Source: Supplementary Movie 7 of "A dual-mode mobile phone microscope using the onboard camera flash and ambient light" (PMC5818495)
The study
The authors build a 3D printed clip that holds a second phone camera lens in front of an iPhone 6s camera, making a 1x microscope. The phone's own flash gives transmitted brightfield light, and ambient light gives darkfield. They test it on resolution targets, cells, cattle sperm and pond water.

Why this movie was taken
It is part of the pond-life demonstration. Pond water (Carlton Gardens, Melbourne) was put untreated into a glass capillary slide, 3 mm wide and 0.3 mm deep. This is a single-panel brightfield colour view of one unlabelled zooplankton (species not given), filmed while it was stationary. The focus is changed during the video, so changes in sharpness can come from focus as well as from the specimen. A third-party camera app was used for focus control. No stain or fluorescent marker is used. Frame interval, digital zoom and focus step are not stated, and the first and last frames show no clock or scale bar. Zooplankton in these samples measured about 0.05 to 0.3 mm.

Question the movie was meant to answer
What can be seen of the organism and its surroundings at different focal depths with this phone microscope?

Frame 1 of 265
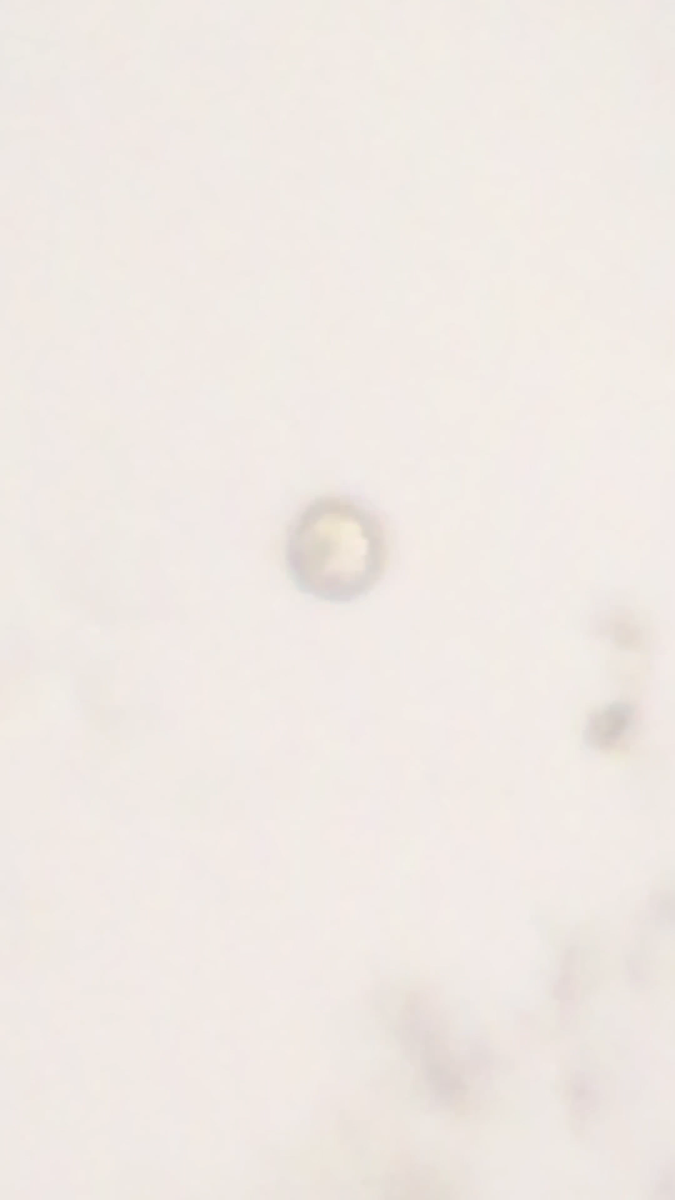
The organism is a small pond zooplankter of unstated species, resting in untreated water inside a capillary 0.3 mm deep. Animals and protists of this size usually live by grazing bacteria, algae and detritus, swimming or drawing in food with cilia, flagella or pseudopods. Many also spend time still, either feeding while settled, contracted, or enclosed in a shell or cyst. With no stain, contrast comes only from how the body absorbs and bends the flash light. The authors filmed it while stationary so that changing focus could step through its depth and the surrounding water.

At this first focal setting the body is almost circular, with a darker rim around a brighter, uneven centre. The rim is where a curved surface, whether a cell cortex, cuticle or shell, would bend light away from the lens. The bright centre may be light focused by the rounded body, or a clearer interior, so I would not call it a nucleus, vacuole or gut. No cilia, appendages or mouth are resolved. A contracted ciliate or rotifer, a testate amoeba seen face-on, or a cyst would all fit.

Nearby lie blurred clumps, probably detritus or algal aggregates at other depths, typical of the material such grazers live among. One frame cannot show whether the organism is active.

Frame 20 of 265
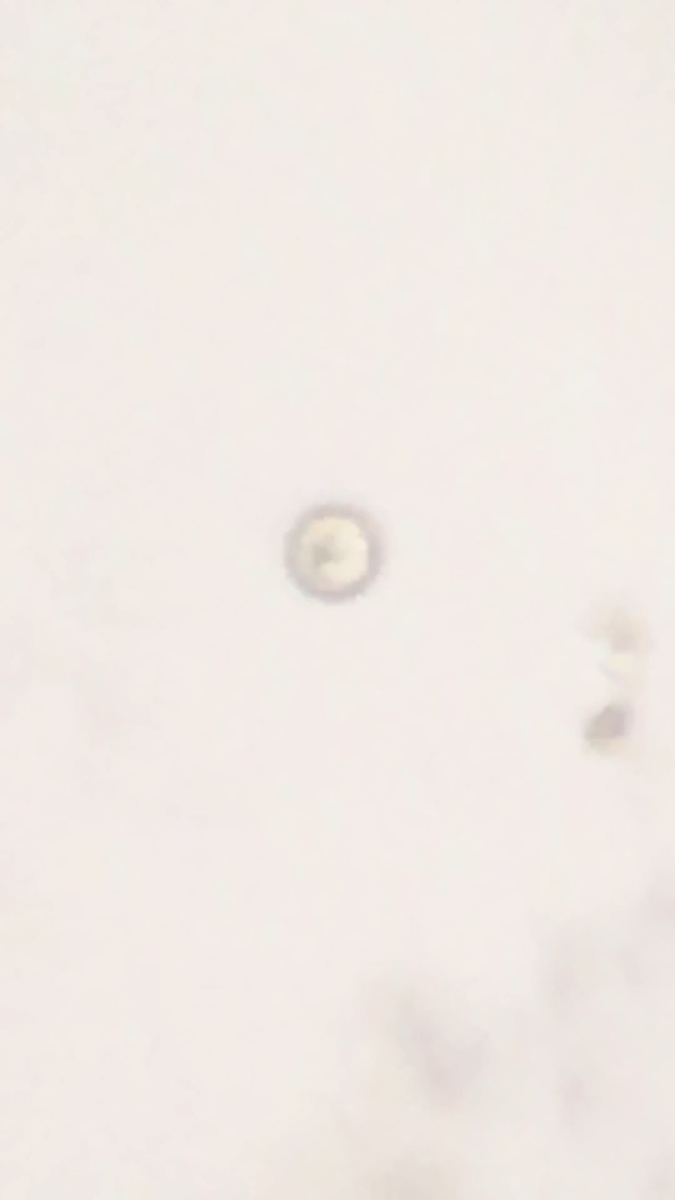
The organism stays at rest, keeping its round outline and diameter with no sign of contraction, extension or swimming. Its dark margin tightens into a narrower, continuous ring as the particle beside it also gains definition, so the focal plane has probably moved closer to both. The larger clumps stay blurred, which suggests they lie at another depth.

A small dark patch, slightly off-centre, gradually becomes distinct within the bright interior. It was faintly hinted at earlier, so it is more likely a standing structure coming into focus than something newly formed. It scatters or absorbs more light than its surroundings, as ingested food, a dense organelle or a rotifer's jaws could, while in a testate amoeba such as *Arcella* the shell opening could also stand out. The interior is therefore not uniform, and a purely lens-like bright centre becomes less likely. The smooth ring fits a firm wall or shell, but a rounded naked cell could also refract this way.

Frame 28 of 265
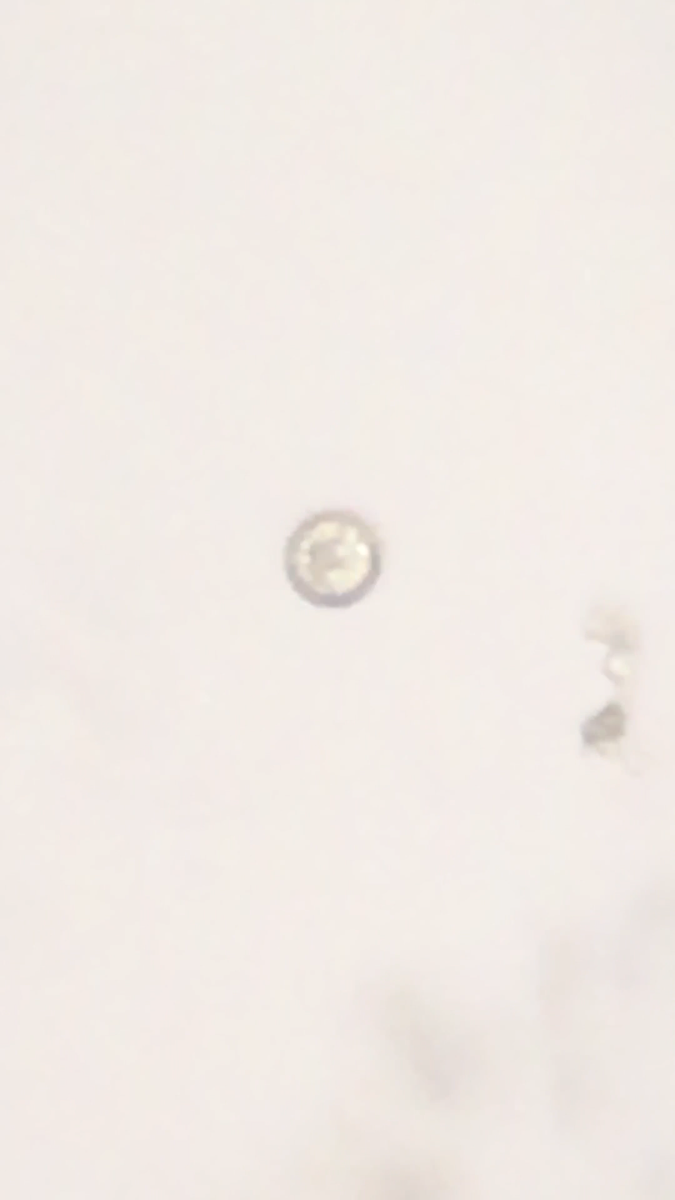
The organism stays quiescent, with its round margin and diameter unchanged, while the focus moves further into the depth it shares with the neighbouring particle. Its interior now resolves into many small bright granules, several of them lying just inside the dark ring. Such refractile bodies are probably stored lipid or carbohydrate, food vacuoles or ingested algae; many protists and resting stages pack their cytoplasm with reserves in this way, but without stain I can't tell which.

The central dark patch spreads into an irregular, mottled area, which weakens my earlier suggestion of a single compact structure such as jaws or a shell opening. It may be the shadowed gaps between granules, or a looser mass of contents. Because the detail emerges steadily as the neighbouring particle separates into a dark grain and paler pieces, refocusing explains it better than cytoplasmic streaming. The ring remains smooth, with no cilia or pseudopods resolved, so a cyst, a shelled amoeba and a contracted cell all remain possible.

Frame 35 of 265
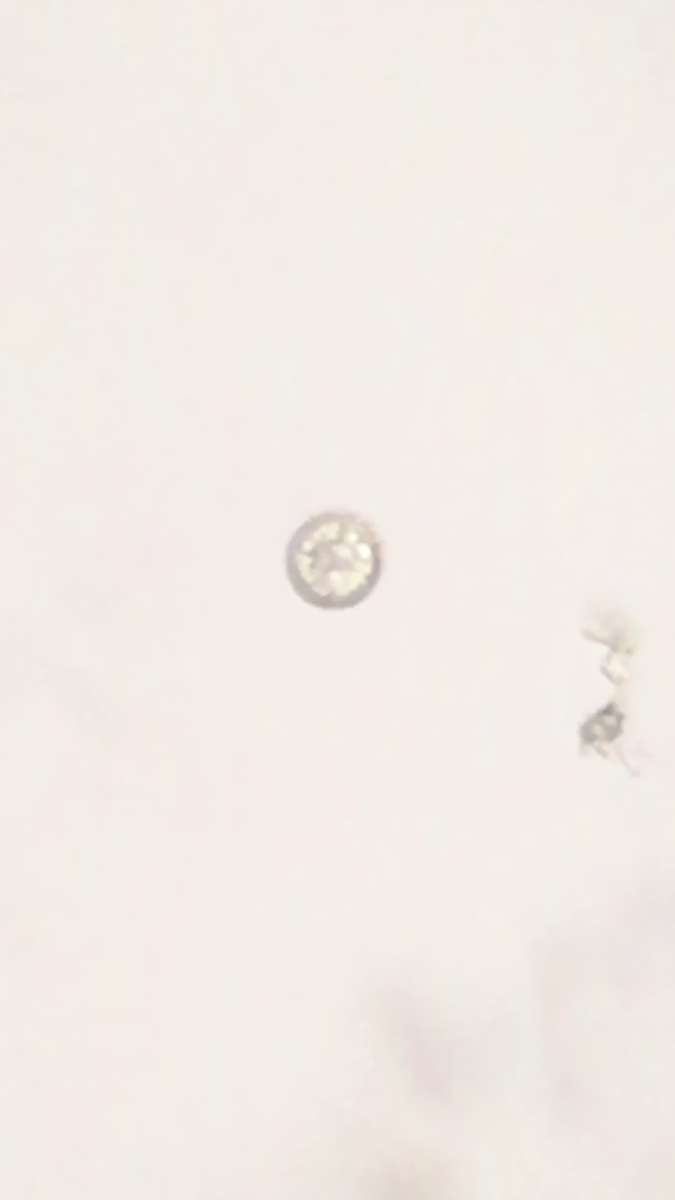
The organism remains at rest, and its contents look like a lasting arrangement rather than moving cytoplasm: the bright bodies and darker centre keep roughly the same places while they sharpen. The bright bodies now form an uneven, broken ring around the darker middle, with narrow dark gaps between some of them. Packed reserves or food vacuoles around a less refractile centre could produce this, though the centre can't be identified as a nucleus or a shell opening.

A smooth, greyer band separates the granular mass from the outer edge. It could be a thick cyst wall, the side of a shell, or a granule-free cortex; in *Arcella*, for example, the cell often sits back from its shell. Refraction at a curved edge could also widen this band, so it does not prove a wall.

The neighbouring particle sharpens at the same time, showing thin projections and a mottled dark piece, probably fibrous detritus with mineral or algal material. This again favours refocusing over activity by the organism.

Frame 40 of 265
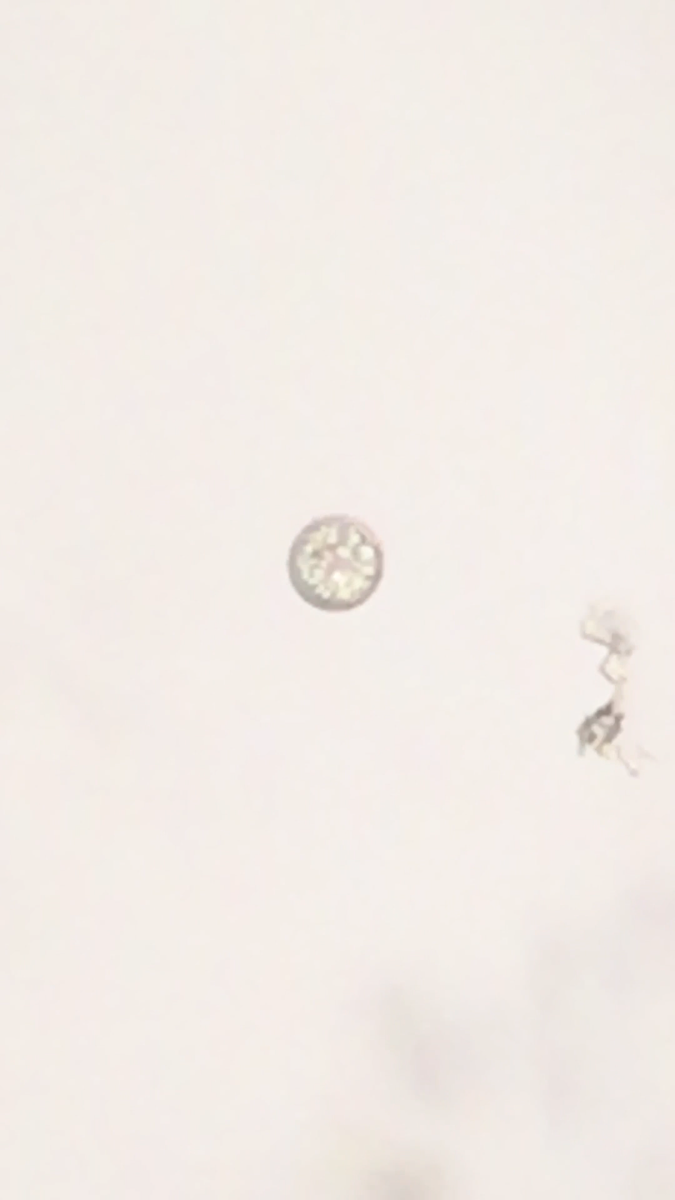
The organism remains quiescent, and its body now reads as a rounded mass packed with many separate refractile bodies. They resolve across much of the middle as well as the periphery, with small dark gaps between them. This weakens my earlier picture of a broken ring around a less refractile centre: much of that darker middle was probably granules at a depth not yet in focus. Similar packing is known from resting eggs loaded with lipid reserves, and cysts can hold stored granules, but well-fed active cells can look much the same.

The outer edge narrows to a finer line, while the grey band inside it stays wider on one flank, roughly at right angles to the direction of the detritus. The contents may sit off-centre within a wall or shell, though a tilted body or slanted flash light could also produce this unevenness. The detritus sharpens at the same time, so refocusing explains most of the new detail; a small turn of the body could hide within it.

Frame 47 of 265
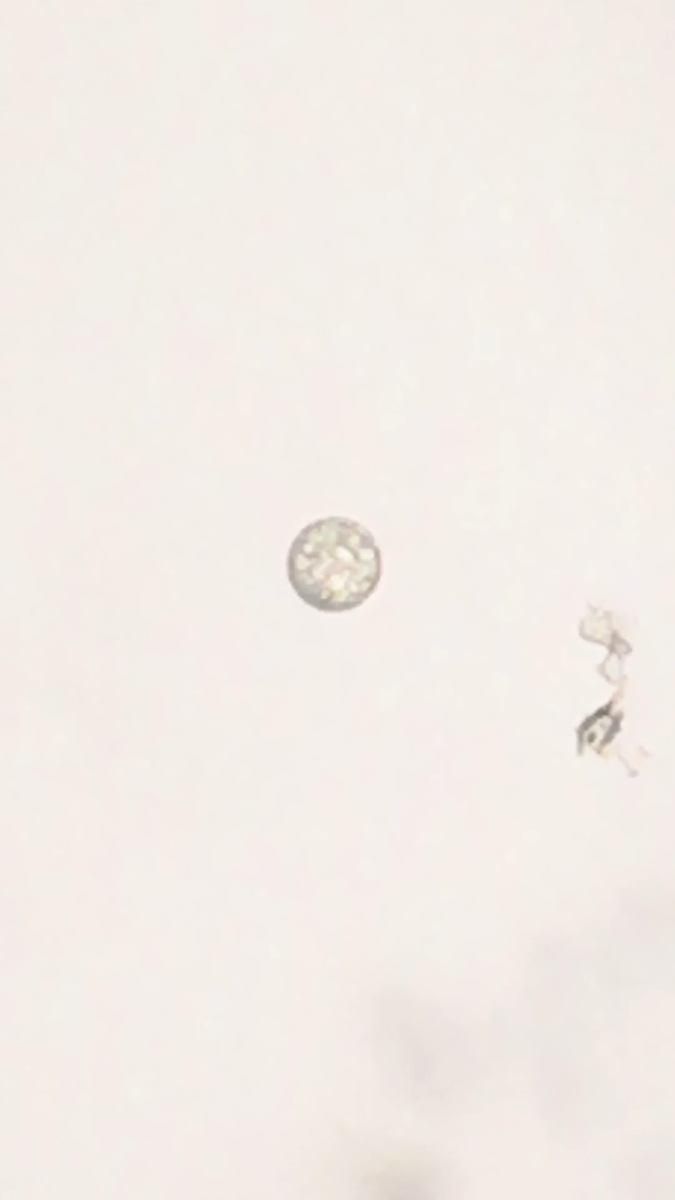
The organism stays quiescent, and its refractile bodies appear to fill its depth rather than lie in one layer. As the focus moves on, the bright spots of the previous view lose some of their crisp separation. A somewhat elongated bright body becomes more obvious near the centre, while larger ones near the margin stay in place. Since the pattern shifts gradually without any granule travelling across the body, stacked inclusions coming in and out of focus explain it better than streaming. Such dense loading fits stored reserves or food vacuoles, and doesn't separate a cyst or egg from a well-fed cell.

The grey crescent persists on the same flank, to one side of the detritus direction, while the outline stays smooth. Contents sitting off-centre inside a covering would do this, but slanted light would persist just as well. The neighbouring detritus keeps sharpening, now showing a dark grain within a paler gap, so its best focus is probably at a slightly different depth from the granules that were crispest earlier.

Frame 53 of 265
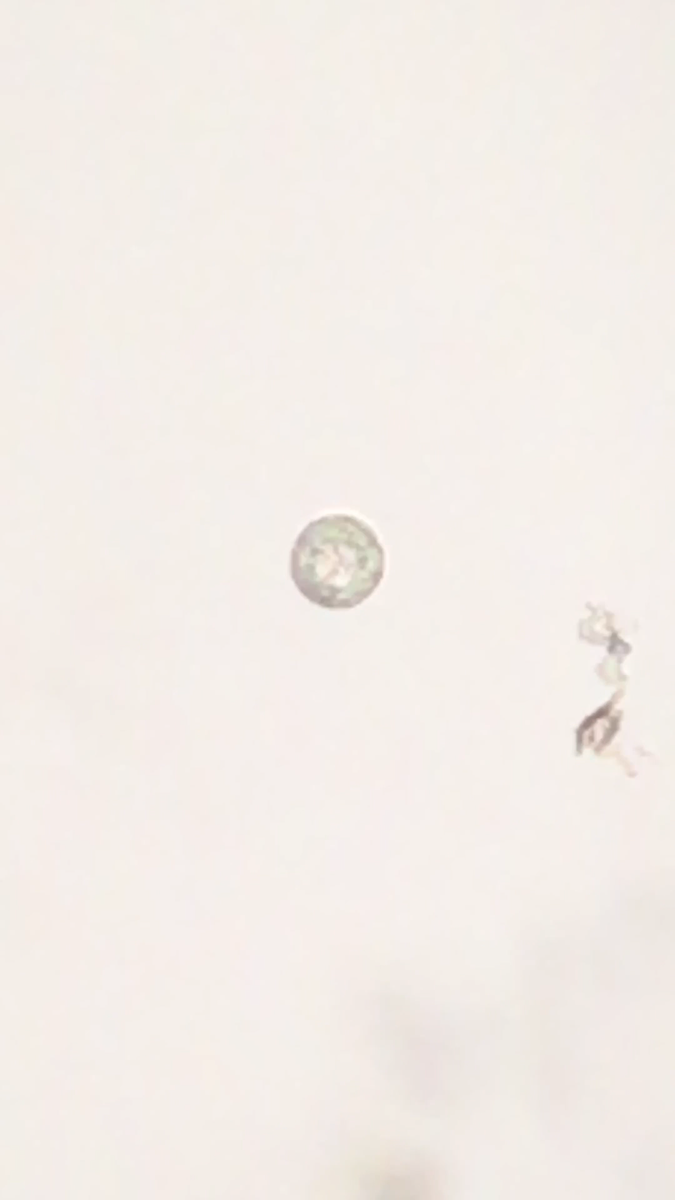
The organism stays quiescent, and the focus has probably passed the depth where its inclusions looked sharpest. The refractile bodies near the margin dim first and merge into a mottled grey zone, while a pale cluster of granules stays bright in the middle. A rounded body could produce this if the focus is nearing its upper or lower surface, where less of the periphery lies in the focal plane; the granules need not have moved inward.

A thin bright halo now follows part of the outer edge, where earlier the light gathered inside a dark rim. This reversal is expected when refocusing through a body denser than water, and fits dry, reserve-rich or protein-packed contents without proving a cyst.

The grey crescent is less distinct as greyness spreads round the margin, so the case for off-centre contents weakens. A faint tint there could be algal pigment, but the detritus changes tint and loses its dark grain too, so colour fringing is likelier.

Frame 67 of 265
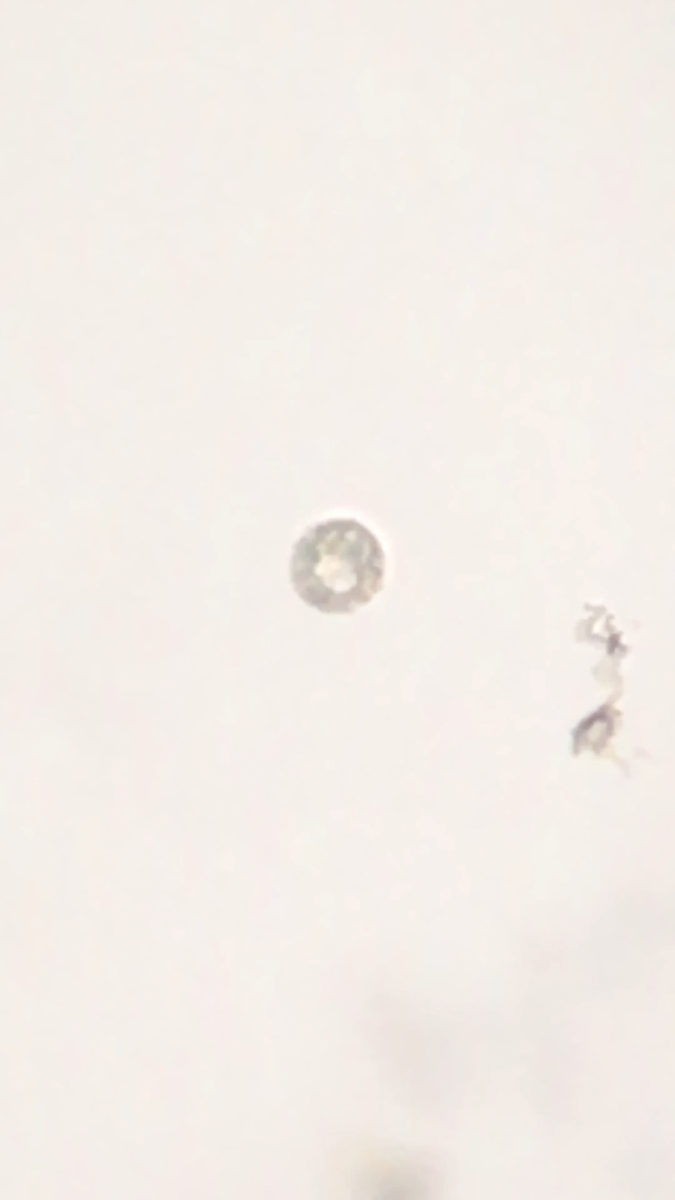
The organism may not be entirely still. Its outline and diameter hold, but the body shifts gradually by a few percent of its width relative to the detritus. A loose body drifting or starting to roll would do this, as would slow propulsion by unresolved cilia or flagella, though focusing under slanted light can also displace objects at different depths.

The contents rearrange more than the detritus changes: the central granule cluster gives way to a compact bright patch, while small bright bodies separate nearer the margin, in a pattern that differs from one moment to the next. Refocusing through stacked inclusions still explains much of this, with the central patch probably light gathered by the rounded body. But slow rotation or internal movement is now a real alternative, so my earlier notes dismissed motion too firmly. A rolling spherical algal colony also joins the candidates, although no separate cells are resolved. The tint fades in both body and detritus, favouring colour fringing over pigment.

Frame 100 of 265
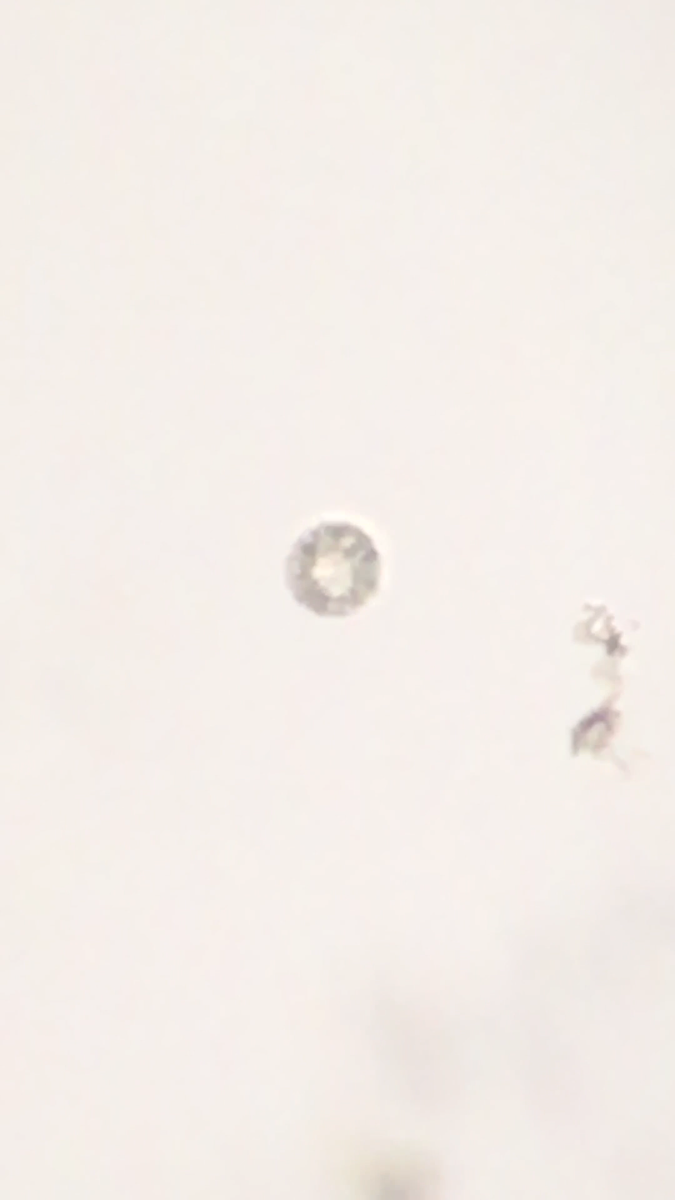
The organism is loose: it sidles and turns slightly while everything around it stays put. Its body slips about a twentieth of its width, mostly sideways past the detritus rather than directly away from it, although the detritus holds the same place and sharpness from soon after frame 67. With focus this steady, refocusing can't explain the shift.

The contents change too. The bright bodies near the margin regroup and dark gaps radiate around the pale middle, with the clearest step between about frames 91 and 100, when the pattern turns by a few degrees as the body edges along. Turning and slipping together fit a rounded body rolling a little on or near the glass. A weak local current could push it, and slow beating of unresolved cilia could as well; the settled detritus would resist such a current, so it doesn't separate the two. Movement of the cell within a covering is a further possibility, but the outline moves as well, so it can't be the whole explanation.

The bright patch stays near the centre with its edge growing more ragged, which suits light gathered by the rounded body and its inclusions better than an off-axis vacuole. The unchanged round outline still fits a cyst, egg or colony, and nothing here is active swimming.

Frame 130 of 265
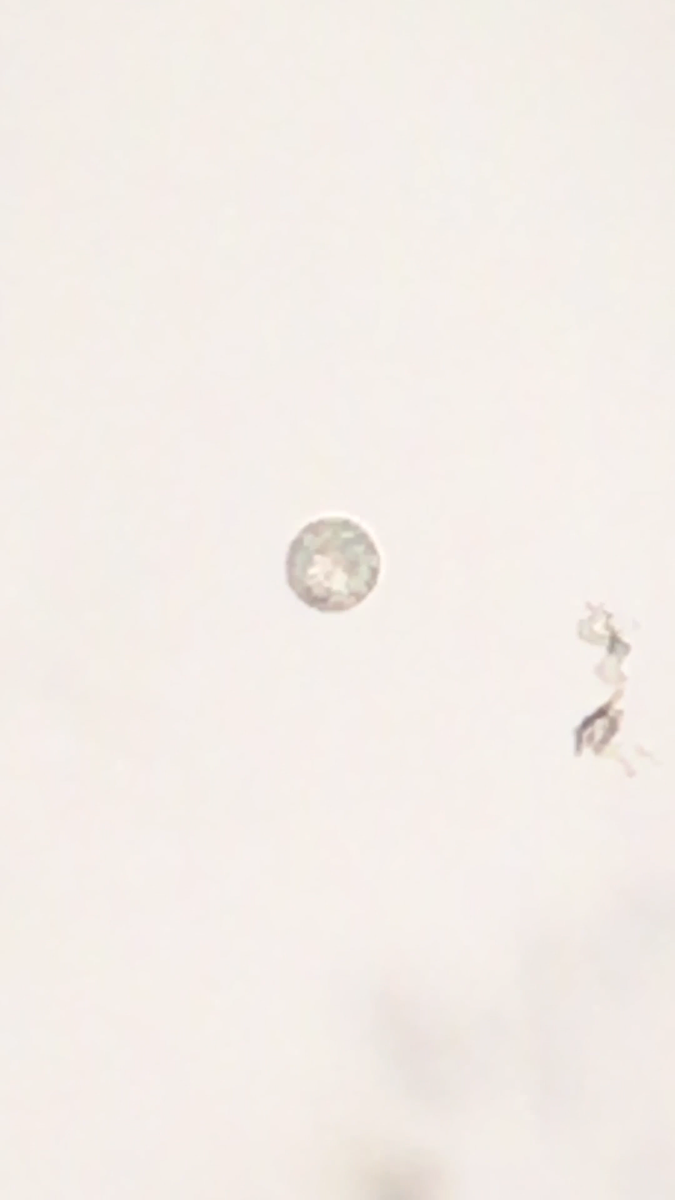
The organism is rocking slightly rather than lying fully at rest. While the focus still holds, its contents keep the turned layout until about frame 110. They then turn a few degrees more between about 110 and 120, into a pattern close to the one seen around frame 75. The body also slides part of the way back, while the detritus and the distant clumps don't move. A to-and-fro change of this kind suits a loose body swaying in weak water movement, or one nudged by cilia too fine to see. Steady streaming would be less likely to bring the same pattern back.

From about frame 122 the focus moves again, and the body is displaced by about a twentieth of its width in step with the sharpening detritus. That later shift is mostly an effect of refocusing, unlike the earlier one. As it happens, the compact central patch breaks up into pale granules in a finely mottled body, so the patch was probably their light blurred together rather than a vacuole.

The margin takes on a faint tint again as the detritus loses its own, so pigment remains unproven. A cyst, an egg or a resting cell packed with reserves fits well.

